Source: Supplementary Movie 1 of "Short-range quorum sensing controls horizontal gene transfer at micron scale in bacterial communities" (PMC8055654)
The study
The authors grow two Bacillus subtilis genotypes (PY79 background) together as a monolayer in microfluidic chambers, and compare over what distance different quorum-sensing systems let cells communicate.

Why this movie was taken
It shows one growth chamber with the ComQXP system, a design in which the signal is sensed without being irreversibly taken up by cells. Producers (constitutive BFP, shown in cyan) make and sense the signal; receivers (constitutive RFP, red) can only sense it. Both genotypes carry a YFP reporter (yellow) that is expressed on sensing the signal. The same chamber is shown in three stacked panels: top, BFP and RFP; middle, BFP and YFP (overlap can look green); bottom, YFP only. Chambers are 100 × 60 × 0.83 µm and open on one side into a channel of flowing medium, at 37 °C. A clock is printed in each panel, from 0 h 0 min to 12 h 45 min; there is no scale bar.

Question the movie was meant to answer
How is the YFP response distributed across the chamber relative to the producers, and does this change over time?

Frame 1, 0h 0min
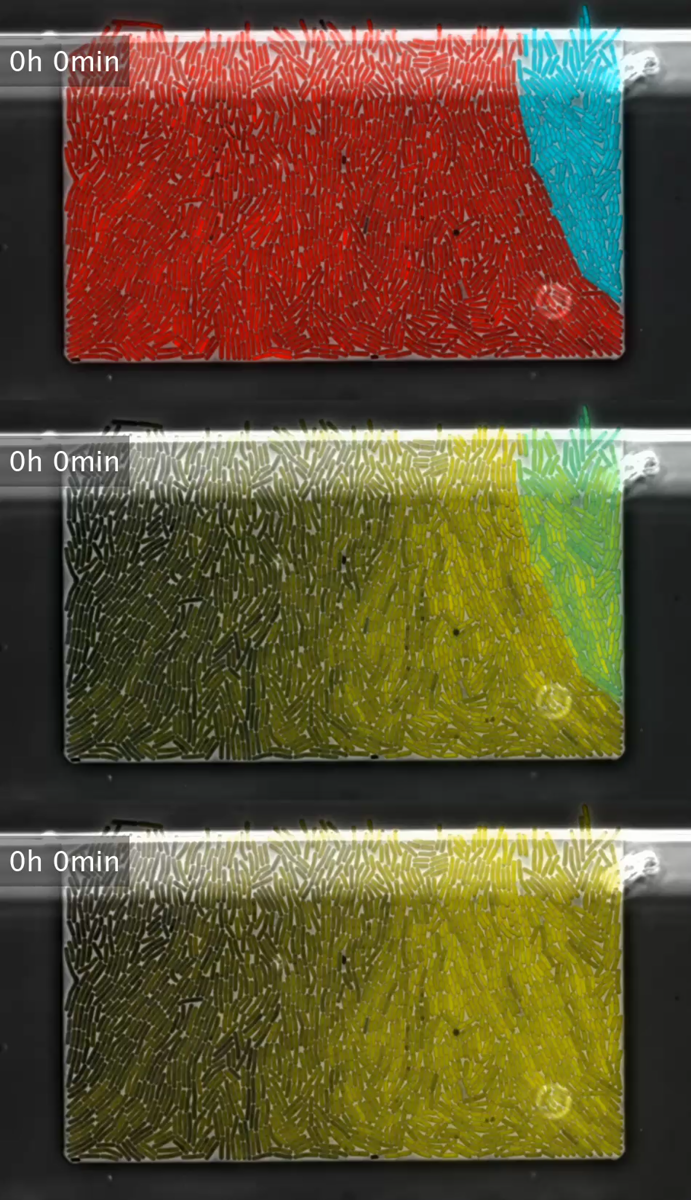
The community is a packed, one-cell-thick sheet of *Bacillus subtilis*, fed by diffusion from the flowing channel. Growth pushes surplus cells out of the open side, where some already protrude. In ComQXP signalling, known from other work, ComQ isoprenylates the peptide ComX, which binds the membrane kinase ComP; ComP then phosphorylates the transcription factor ComA (PMC4008528), which here presumably drives the YFP reporter. Sensing need not consume ComX, so receivers should let it spread, with loss mainly into the flow. The experiment asks how far from producers cells respond, and whether that range holds.

At time zero, the BFP producers form one compact patch along a side wall at the opening, tapering toward the back. They meet the RFP receivers at a sharp border, as expected when daughters stay beside their mothers. The response is already on and ignores that border: YFP is as strong in adjacent receivers as in producers, falls to about half some 48 µm from the border, and is near-dark by the opposite wall. On that far side, deep cells look somewhat brighter than those near the opening, consistent with ComX washing out there. Since YFP is probably stable, it reports recent signalling history, and scattered dim cells among bright neighbours suggest individual variation.

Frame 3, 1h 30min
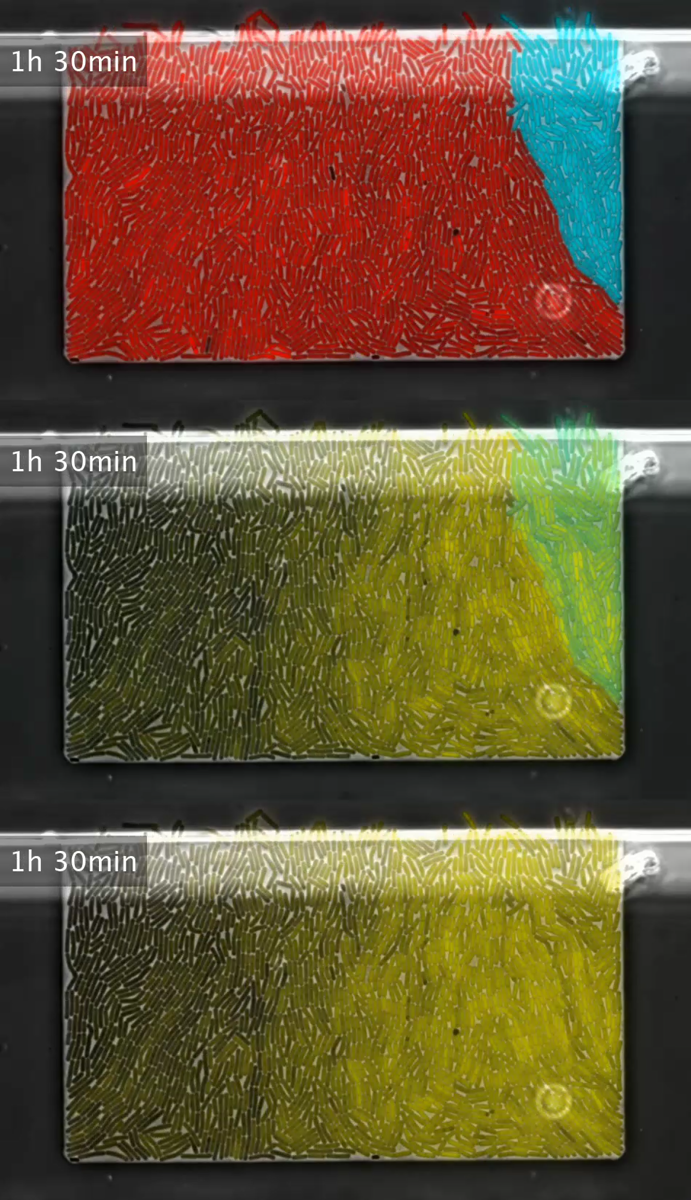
The community is holding its signalling gradient roughly steady while the cells that make it up turn over. The printed hour runs one ahead at 30 and 45 minutes past, so this is only about half an hour on. The rods are rearranged throughout the sheet and different cells now protrude from the opening, so growth is still pushing cells out. That is probably less than one doubling, too short for dilution to erase a stable YFP, so the pattern could still be partly a record of earlier signalling. Bright cells have not dimmed, though, which fits continued expression and a ComX supply that roughly balances loss into the flow.

YFP still runs from strong near the producers, through intermediate receivers mid-chamber, to near-dark cells at the opposite wall, with no clear advance or retreat. Producers are no brighter overall than adjacent receivers, as expected if both sense a shared external pool rather than producers mainly sensing their own ComX. The genotype border stays sharp and nearly fixed, shifting only about 1 µm toward the receivers at the opening. This suggests similar growth and outflow on both sides, so the ComX source has barely changed.

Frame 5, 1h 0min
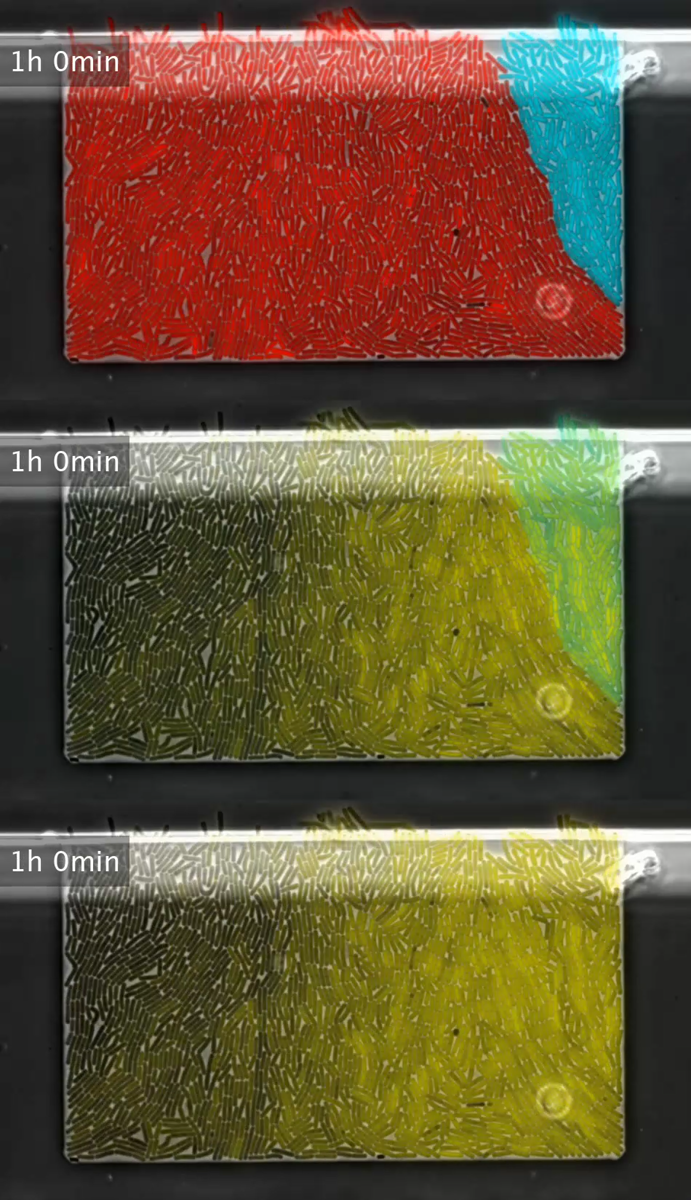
The community is still holding a steady response at 1 h, now with evidence about how its cells move.

The protruding rods have been replaced again, while a dark rod near the back wall, low in both RFP and YFP and possibly a dead or dying cell, has barely moved since it appeared. That fits growth-driven flow, slow at the closed end and fastest at the opening, where each cell is pushed by all the growth behind it.

YFP streaks in producers and receivers run mainly from back to opening, probably lineages that inherit similar reporter levels and are stretched by this flow. Because cells travel mainly along the border, they should carry little YFP across it. The lateral gradient, whose dim and bright zones have not clearly shifted, therefore more likely reflects ComX diffusion than migrating bright cells. Producers splay about 3 µm over the receivers right at the opening, where cells are least confined, but the border deeper inside moves by no more than about 1 µm.

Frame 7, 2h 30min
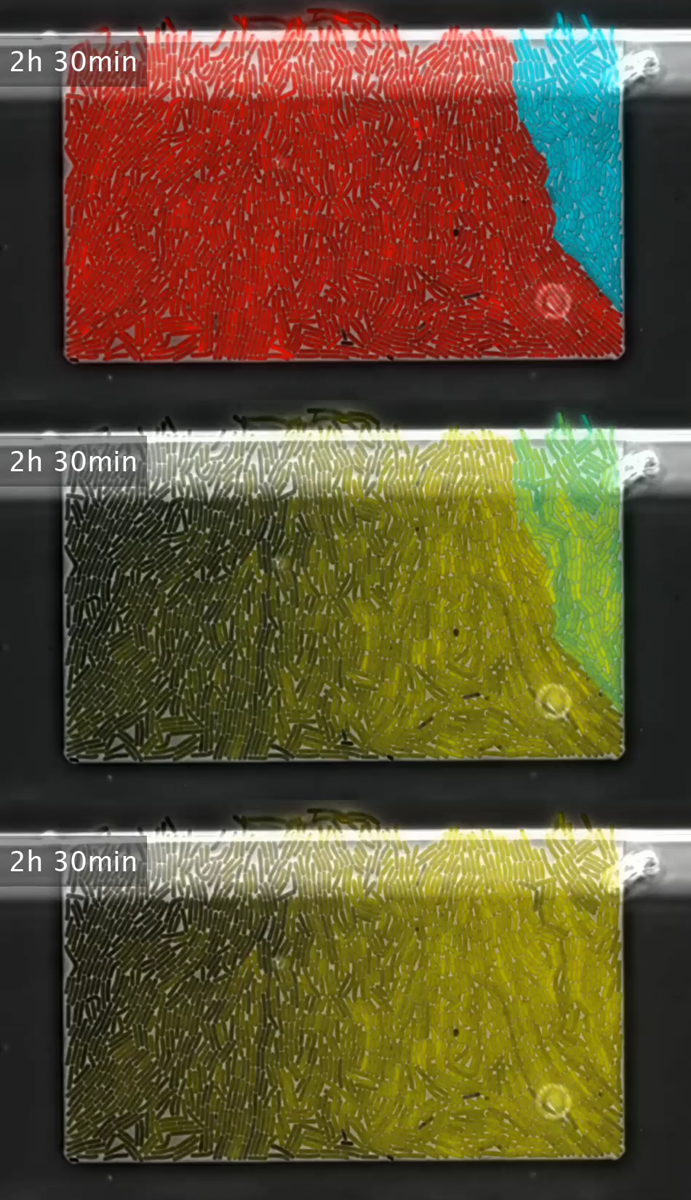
The community keeps its ComX response in place while growth reshapes the border between genotypes. About half an hour has passed, to 1 h 30 min.

Receivers have gained about 3 µm at the opening, undoing the producers' splay there, and the border is now more kinked mid-chamber. Neighbouring files probably jostle as they grow outward, so a drift that reverses need not mean either genotype is fitter.

The YFP gradient has not clearly moved, so this slight narrowing of the source has had no visible effect yet. A distinct dim file now winds among brighter producers, and similar dim files of receivers curve along the border. Because adjacent cells should meet nearly the same ComX, these files probably share low reporter expression by inheritance, and making ComX does not ensure a strong response. Additional dark, possibly dying cells have appeared by the back wall, where outflow is slow.

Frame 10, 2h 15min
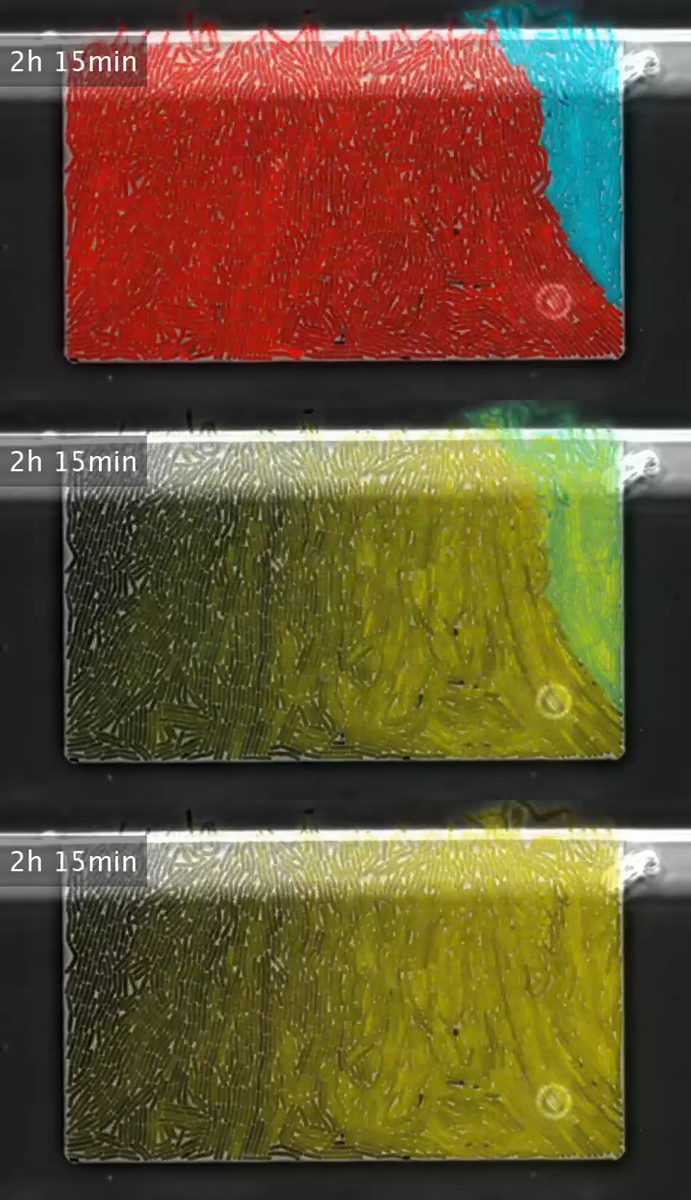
The community keeps its lateral ComX response while producers lose ground inside the chamber and spread at its mouth. This is 2 h 15 min, some 45 minutes on.

Receivers bulge up to about 4 µm further into the producer patch in its outer part, and less deeper in. At the opening, producers fan the other way and protrude as a tangle, probably because cells leaving confinement can bend and spill sideways, while long receiver chains outside have been swept off. Uneven pushing between files could explain the inward shift without a fitness difference.

YFP still fades across the receivers with no clear retreat, so this small loss of ComX source is probably tolerated or buffered by stable reporter. The dim producer file has mostly gone, leaving a remnant near the opening, as expected if outflow expels lineages. Dark bodies deeper inside barely move while neighbours flow past, so they are probably dead or stuck.

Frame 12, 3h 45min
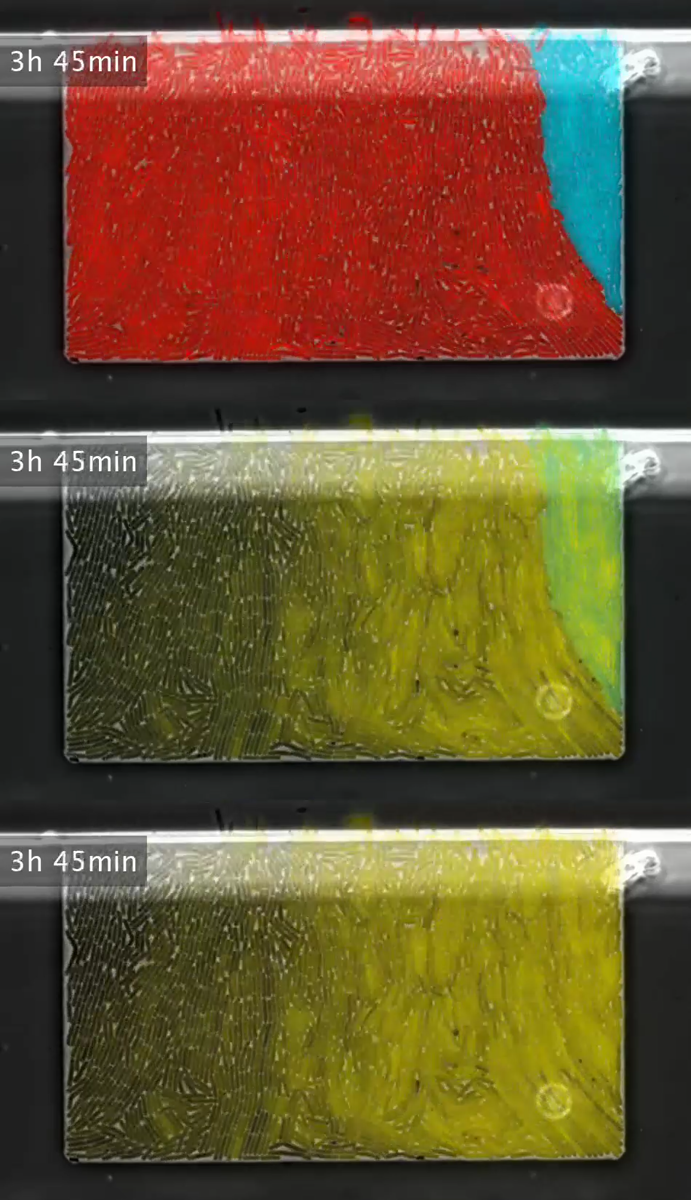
The community keeps its ComX response while the producers' spread at the mouth is undone. About 30 minutes have passed, to 2 h 45 min. The tangle of protruding producers is gone, probably torn off by the flow. Receiver files have moved several micrometres toward the producers at the opening, while the border deeper inside barely moves and its mid-chamber kinks smooth out. The lasting part of the patch is therefore the part anchored deep along the wall, where new cells replace those lost.

YFP stays strong in receivers out to roughly mid-chamber and dim beyond, so losing producers at the mouth has not visibly cut signalling; their ComX was probably mostly washed away anyway. The bright-to-dim transition looks slightly steeper, but softer focus could contribute.

Two dark rods creep about 3–4 µm outward, so they are carried by slow inner flow, whereas a round dark body, in the same place since the start, stays fixed and is probably stuck.

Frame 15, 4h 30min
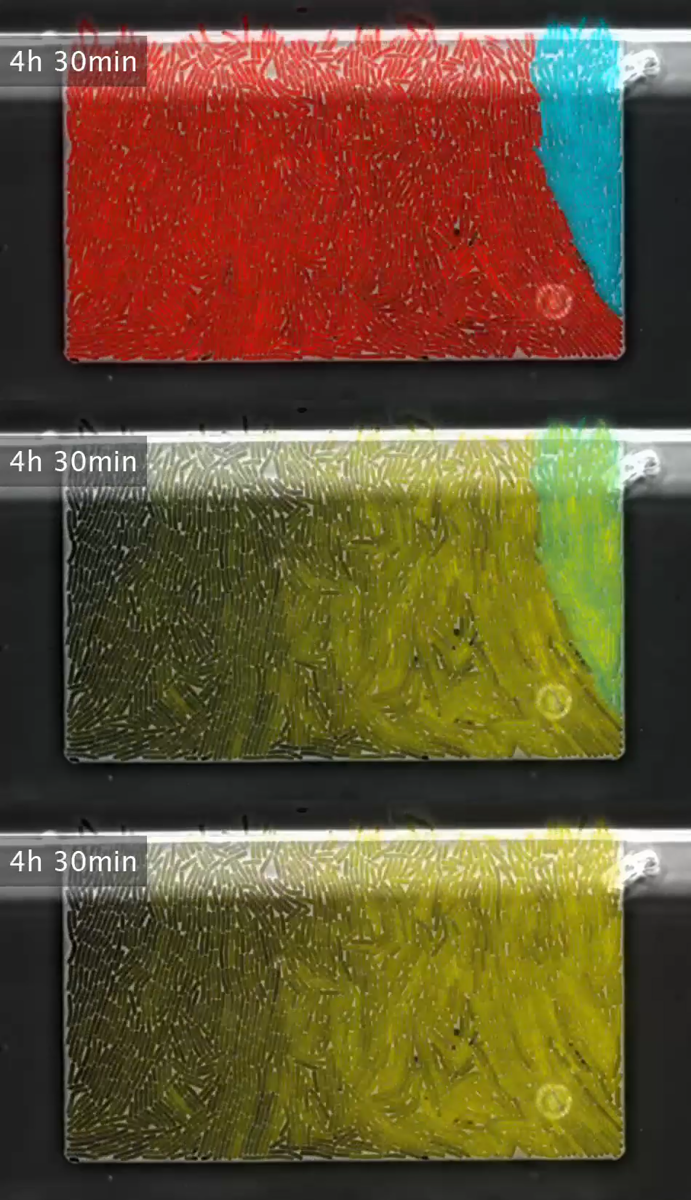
The community holds its ComX response, but cell lineages now seem to make the gradient less smooth. Mid-chamber, straight files of dim receivers lie directly beside brighter, more disordered receivers, giving a fairly abrupt step in YFP that stays in place over these 45 minutes. Focus is sharper now, so blur is unlikely to explain the step I questioned earlier. Diffusing ComX should vary smoothly over one or two cell widths, so the step probably reflects files that mix little sideways and inherit different reporter levels, superimposed on the broader ComX gradient.

A few brighter files at the back wall in the dim half keep their place, as expected if slow-moving founder cells there keep supplying similar descendants.

Producers regain only about 1 µm in the outer half, again a reversible jostle with no clear YFP change. The round dark body has not moved, and dark rods that lay deeper have been carried outward, about 2 µm per quarter hour, until they cluster beside it.

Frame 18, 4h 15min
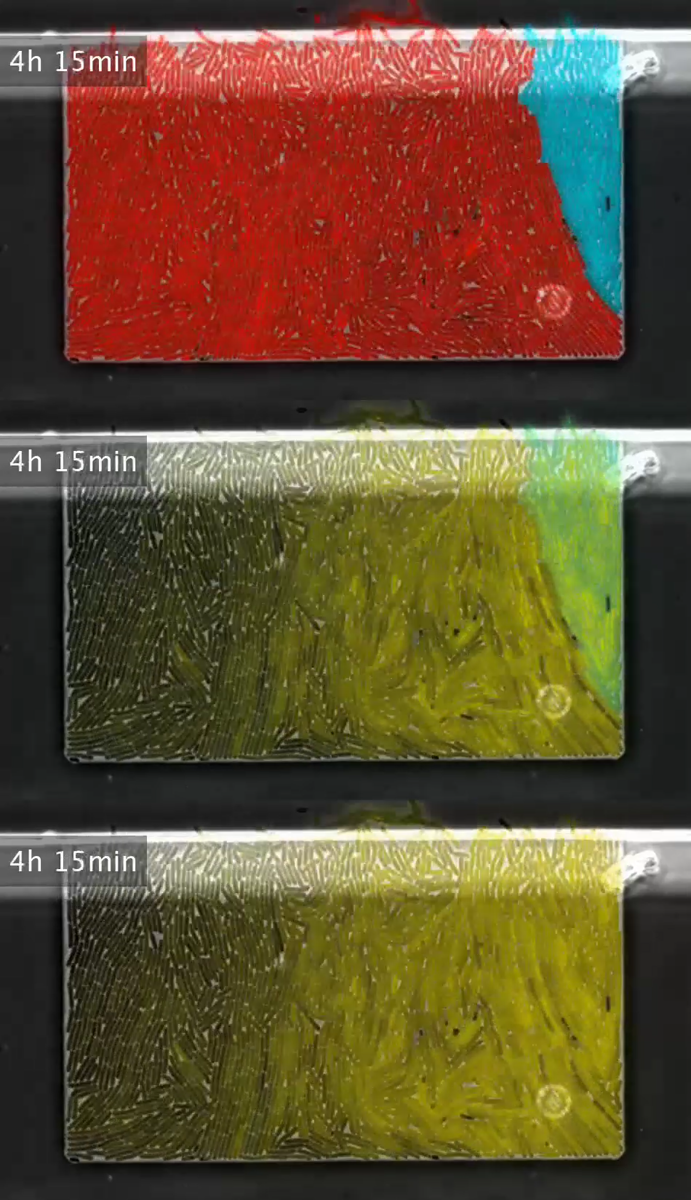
The community keeps its ComX response in place for about another 45 minutes, to 4 h 15 min. YFP still drops abruptly mid-chamber between dim, ordered files and brighter, disordered receivers. Growth keeps replacing the cells there, so the step's persistence favours inherited reporter levels layered on the ComX gradient.

Mid-chamber receivers now build a tangled mat outside the opening, starting as a few chains and thickening steadily. Daughters that stay linked after division would resist the flow this way. The mat carries YFP although ComX there should be washed away, which fits a stable reporter retained after cells leave.

Producers gain about 1 µm in the outer part while the deeper border barely moves, so the anchored source is unchanged. A dark rod lacking BFP and YFP appears abruptly among producers near the side wall. It is probably a dying cell that lost its contents, since dilution by growth would take longer.

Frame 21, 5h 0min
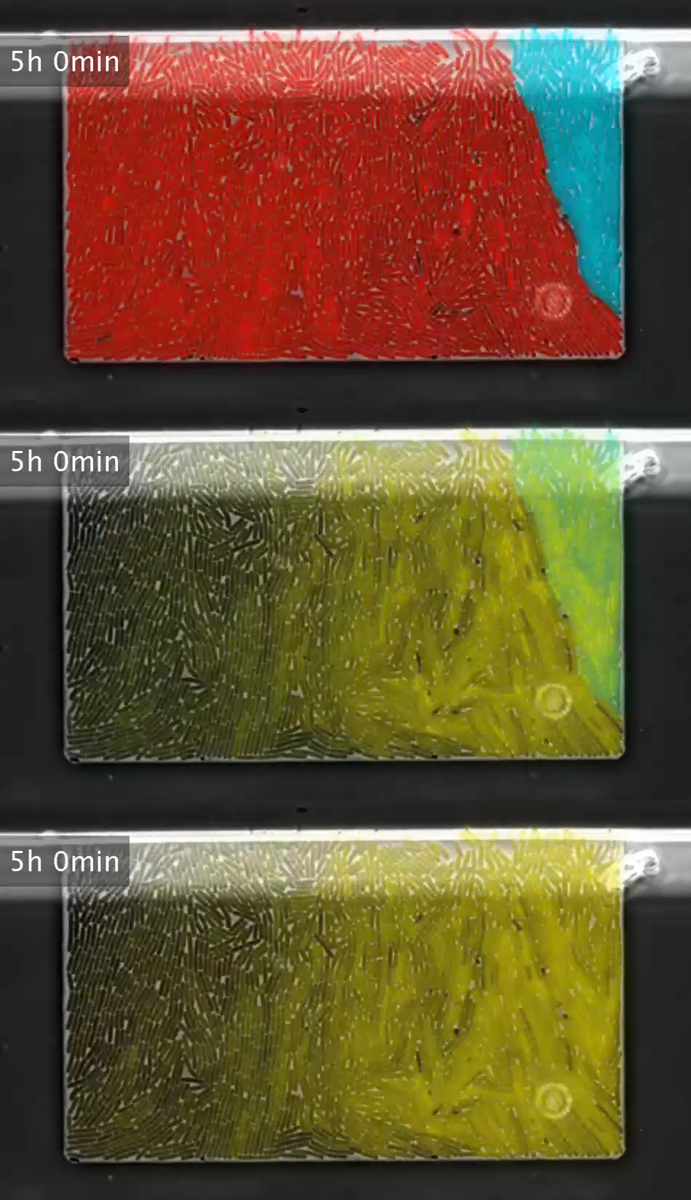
The community keeps its ComX response from wall to mid-chamber while losing much of the sharp YFP step. This is 5 h, some 45 minutes on. Receivers in aligned files of intermediate YFP now fill much of the zone where bright, disordered cells met dim ones, so the response fades more gradually. That supports the step being lineage structure: outflow probably expelled those cells and slower inner founders supplied their replacements, while diffusing ComX maintains the broad gradient. Brighter files anchored at the back wall persist, as expected where turnover of position is slow.

The receiver mat vanished within about 15 minutes, so flow probably tore it off at once. Producers gain two to four micrometres at the mouth, with no matching spread of YFP. The round dark body stays stuck, but the dark rod among producers disappeared within 15 minutes, faster than outflow should carry it; it may have lysed or been a passing object rather than a resident dying cell.

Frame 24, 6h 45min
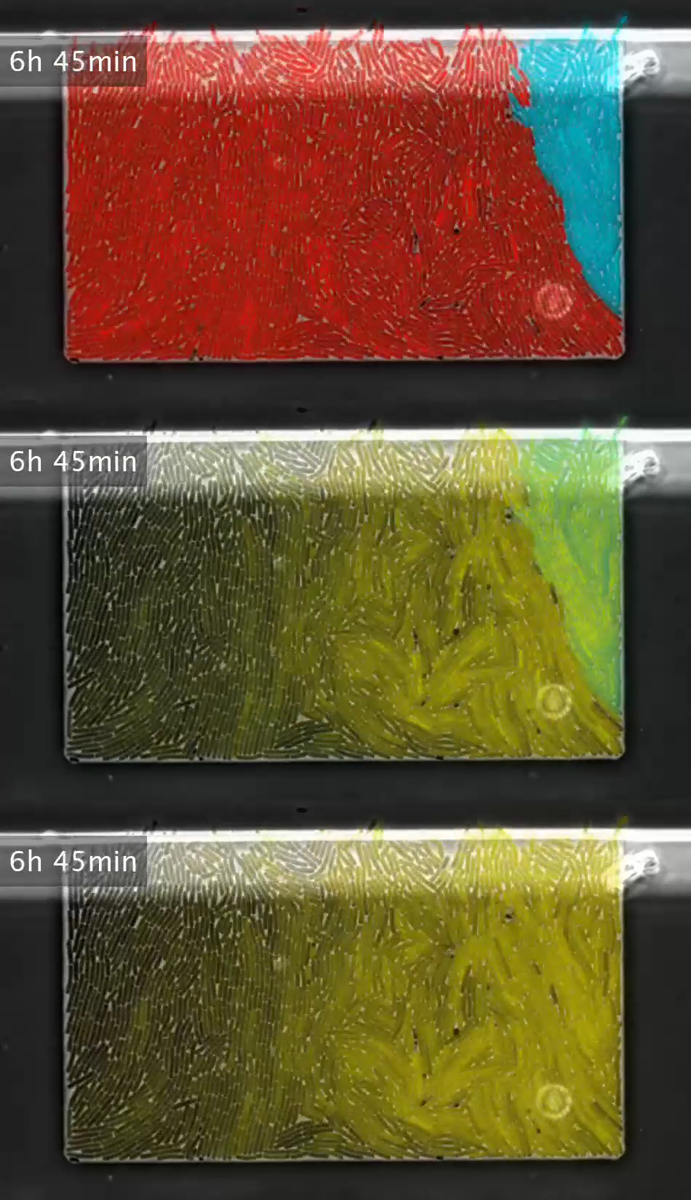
The community keeps the reach of its ComX response while growth reorganises the cells sensing it. About 45 minutes have passed, to 5 h 45 min. A knot of dim, misaligned receivers in the outer part of the chamber has been replaced by aligned files of low to intermediate YFP, while bright receivers nearer the producers now lie more in curved swirls. Compression from growth probably buckles files there. YFP still fades from mid-chamber to the far wall, so the overall gradient does not depend on one cell arrangement, as expected if diffusing ComX sets it and lineages only texture it.

Just outward of the stuck round body, a few low-YFP receivers stand out beside bright neighbours and lengthen into a group about 10 µm long, probably sisters that share weak reporter expression.

Receivers take back a couple of micrometres near the opening, where the border turns ragged and a few cells of each genotype interlock; the deep border barely moves. Producers' YFP streaks now curve too, with dim files beside bright ones, consistent with inherited reporter differences.

